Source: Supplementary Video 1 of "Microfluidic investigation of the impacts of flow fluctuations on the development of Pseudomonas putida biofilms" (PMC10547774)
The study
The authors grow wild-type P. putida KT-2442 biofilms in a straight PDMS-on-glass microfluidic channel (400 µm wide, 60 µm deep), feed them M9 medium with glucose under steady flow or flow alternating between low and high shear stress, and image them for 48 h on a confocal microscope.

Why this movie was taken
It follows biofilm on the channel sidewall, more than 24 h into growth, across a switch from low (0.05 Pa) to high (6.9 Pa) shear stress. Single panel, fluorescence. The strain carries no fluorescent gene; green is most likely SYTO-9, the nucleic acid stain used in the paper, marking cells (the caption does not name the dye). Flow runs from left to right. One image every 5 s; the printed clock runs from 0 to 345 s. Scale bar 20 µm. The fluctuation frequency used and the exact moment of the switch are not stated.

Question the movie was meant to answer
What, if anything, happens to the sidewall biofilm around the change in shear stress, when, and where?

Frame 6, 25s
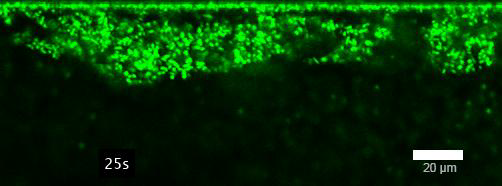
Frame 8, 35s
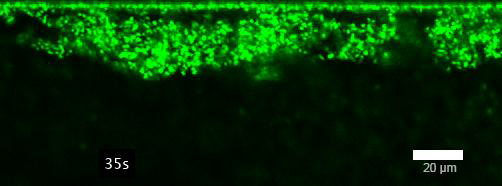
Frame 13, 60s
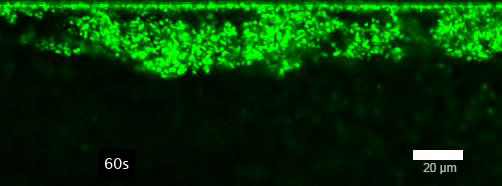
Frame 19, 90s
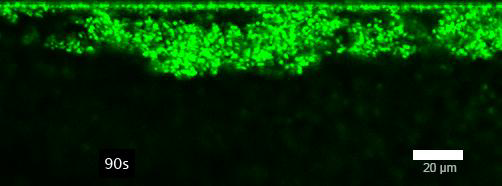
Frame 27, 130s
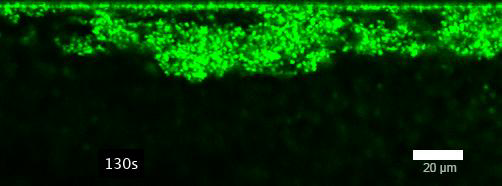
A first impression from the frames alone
Delayed, creep-rupture-like sloughing about 270 s after the presumed rise in shear. Seen: an abrupt deformation by 20 s, decelerating downstream creep (about 0.2 to 0.05 µm/s), renewed faster creep (about 0.1 µm/s) from about 230 s, then loss of roughly 120 µm of biofilm between 285 and 290 s. Established: many soft networks show decelerating, steady and accelerating creep before delayed rupture. Inference: the biofilm's fate depends on how long the stress lasts as well as its peak, so a high-shear pulse shorter than the damage time might leave the colony in place. This could link flow-fluctuation frequency to sloughing. One oddity: visible creep slows to about 0.06 µm/s at 270-285 s, just before rupture, so the final failure was not announced by in-plane acceleration and may have occurred at an unseen attachment.

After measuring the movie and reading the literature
Biofilm clings four minutes, then tears away
In one movie, a bacterial film on a channel wall starts sliding when fast flow apparently arrives, slides slowly for about four and a half minutes while its upstream end frays, and then tears off within five seconds without its main body speeding up first.

A biofilm growing on a channel wall must hold on when the flow surges. In this one movie, holding on and letting go are minutes apart. No flow log, depth view, repeat or short pulse exists, so cause and generality are untested.

For 15 s the film is still: 0 of 114 tracked windows exceed 0.1 µm/s, then 114 of 114 do at 15-30 s. Speed reaches about 0.5 µm/s. The core then slows from 0.131 µm/s at 30-60 s to 0.054 at 115-170 s, moving faster away from the wall, so it shears over a base that holds. The pump needs up to 27.5 s to change speed, which fits the double start. That this is the switch is inferred.

The first reader missed one event. At 175-180 s the downstream part slips: 26 of 27 windows more than double their speed, against 18 of 78 upstream. From about 230 s the upstream edge frays and retreats, 13 of 13 windows faster than in mid-movie; the core rises only modestly, 19 of 28. In the last 20 s, 28 of 28 core and 11 of 13 edge windows slow again. Between 285 and 290 s at least 121 µm of film vanishes, while the wall line keeps its brightness in 277 of 280 columns.

Could a fresh flow pulse have done it? Three lumen specks stay put, and no surviving tuft window moves as far as the 1.0-1.9 µm seen at the switch. But small steps of 0.34-0.45 µm occur in the tuft between 275 and 290 s. My first no-jerk result was unreliable and is withdrawn. A brief pulse stays possible, at about 20%. Focus shifts at 15-35 s spoil brightness measures, not the tracked travel of about 16-37 µm.

The best reading, about 65%, is delayed fracture of this colony under sustained load, probably by loss of attachments, some out of view; the film spans the channel depth. Classic creep rupture should accelerate to the end; the core does not.

The paper calls this detachment immediate. Its still images are 6 min apart and its scans 10-30 min apart, so a delay of 240-275 s is hidden. Its shortest high-shear period is 336 s.

Delayed creep failure is known in Pseudomonas streamers and gels. What remains new is one attached colony with a timed delay and late slowing. Logged steps of several sizes and durations, imaged in depth, would decide it.

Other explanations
1. A second pulse, bubble or upstream impact at 275-290 s: about 20%, raised after rechecking. For: tuft windows step 0.34-0.39 µm at 275-280 s (3 of 4), the lower tuft 0.39 at 280-285, and one tuft window reaches 0.45 at the loss, its largest value after 260 s. My earlier whole-tuft result of -0.01 µm had a high registration error (0.31) and is not relied on. Against: 0 of 4 reach the 1.0-1.9 µm seen at 15-30 s; 3 of 3 lumen specks stay; lumen brightness 12.92 then 12.93. A pulse under 5 s can hide, and a stiffened, crept tuft may respond less.
2. Flow falling late in the pulse: about 3%. For: general slowing in the last 20 s. Against: a falling load does not explain loss then.
3. True switch near 285 s: about 5%. Against: 0 of 114 windows move before 15 s and 114 of 114 just after; transient lumen specks end after 20 s apart from one at 330 s, but they are few.
4. Focus or PDMS bulging: real but partial. Fixed specks dim from 174 to 65 grey levels at 15-35 s, so densification is partly focus. It cannot give tracked travel of about 16-37 µm. Core speed against lumen brightness: rho 0.07.
5. Slow biological weakening of the matrix: about 3%; untested.
6. Load shifted by the downstream slip, or top-wall attachment loss: sub-mechanisms of the main reading, not separable in one plane.

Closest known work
NEAREST, opened: PMC4997318. Streamers of P. fluorescens and P. aeruginosa under steady creeping flow show fast, slowing, near-steady, then accelerating creep over minutes and sudden local failure, some with pauses and resumptions. Same: delayed creep failure of Pseudomonas matrix under steady flow, including irregular steps. Differs: free streamers, necking far from walls after acceleration. LEFT AS NEW: one wall-attached P. putida colony, a timed delay after a flow switch, a downstream slip and upstream fraying, and a body slowing in the last 20 s.
PMC10933735, opened: model of gels with power-law creep, rate minimum, acceleration and failure time falling with stress. Same kind; not biofilm; predicts the acceleration not seen in the core.
PMC9544383, opened in passages: simulated biofilm deformation and sloughing with loading in milliseconds; no minutes-long hold seen in those passages.
PMC8352988, opened in passages: uses a biofilm relaxation time of 18 min (citing Shaw 2004); detachment left out.
PMC10547774, source, opened: same event, called immediate.
Abstract openings only: PMC5896950, PMC12844980, PMC3856045, PMC9055050, PMC10313507. Nine searches run. Older Stoodley-group detachment papers were recalled, not found in search, so not tested; novelty is limited by that.

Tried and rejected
Three-stage creep rupture of the whole body: not supported, 28 of 28 core windows slow in the last 20 s, though 19 of 28 were modestly faster at 230-265 s than at 115-170 s. My first wording "no core acceleration" was therefore too strong and is narrowed to "none just before loss". My first "no jerk, -0.01 µm" was withdrawn: registration error 0.31, and small patches give 0.22-0.45 µm. My omission of the lower-tuft steps (0.42 and 0.23 µm) is corrected. The wall blob's +0.34 then -0.17 µm at 285-295 s is probably contamination by departing biofilm (lower match 0.94), but is unexplained. A creep exponent: not separable from an exponential. A rate minimum near mid-life as a forecast: the lowest smoothed speeds for edge, core and downstream come at about 278 s. Pump pulsation through focus wobble: rho 0.07, no clear period. Lumen specks as a flow clock: too few. Area and brightness as strain: spoiled by focus at 15-35 s and outflow from the frame. PIV in the emptied region at 285-290 s: mismatches, ignored.

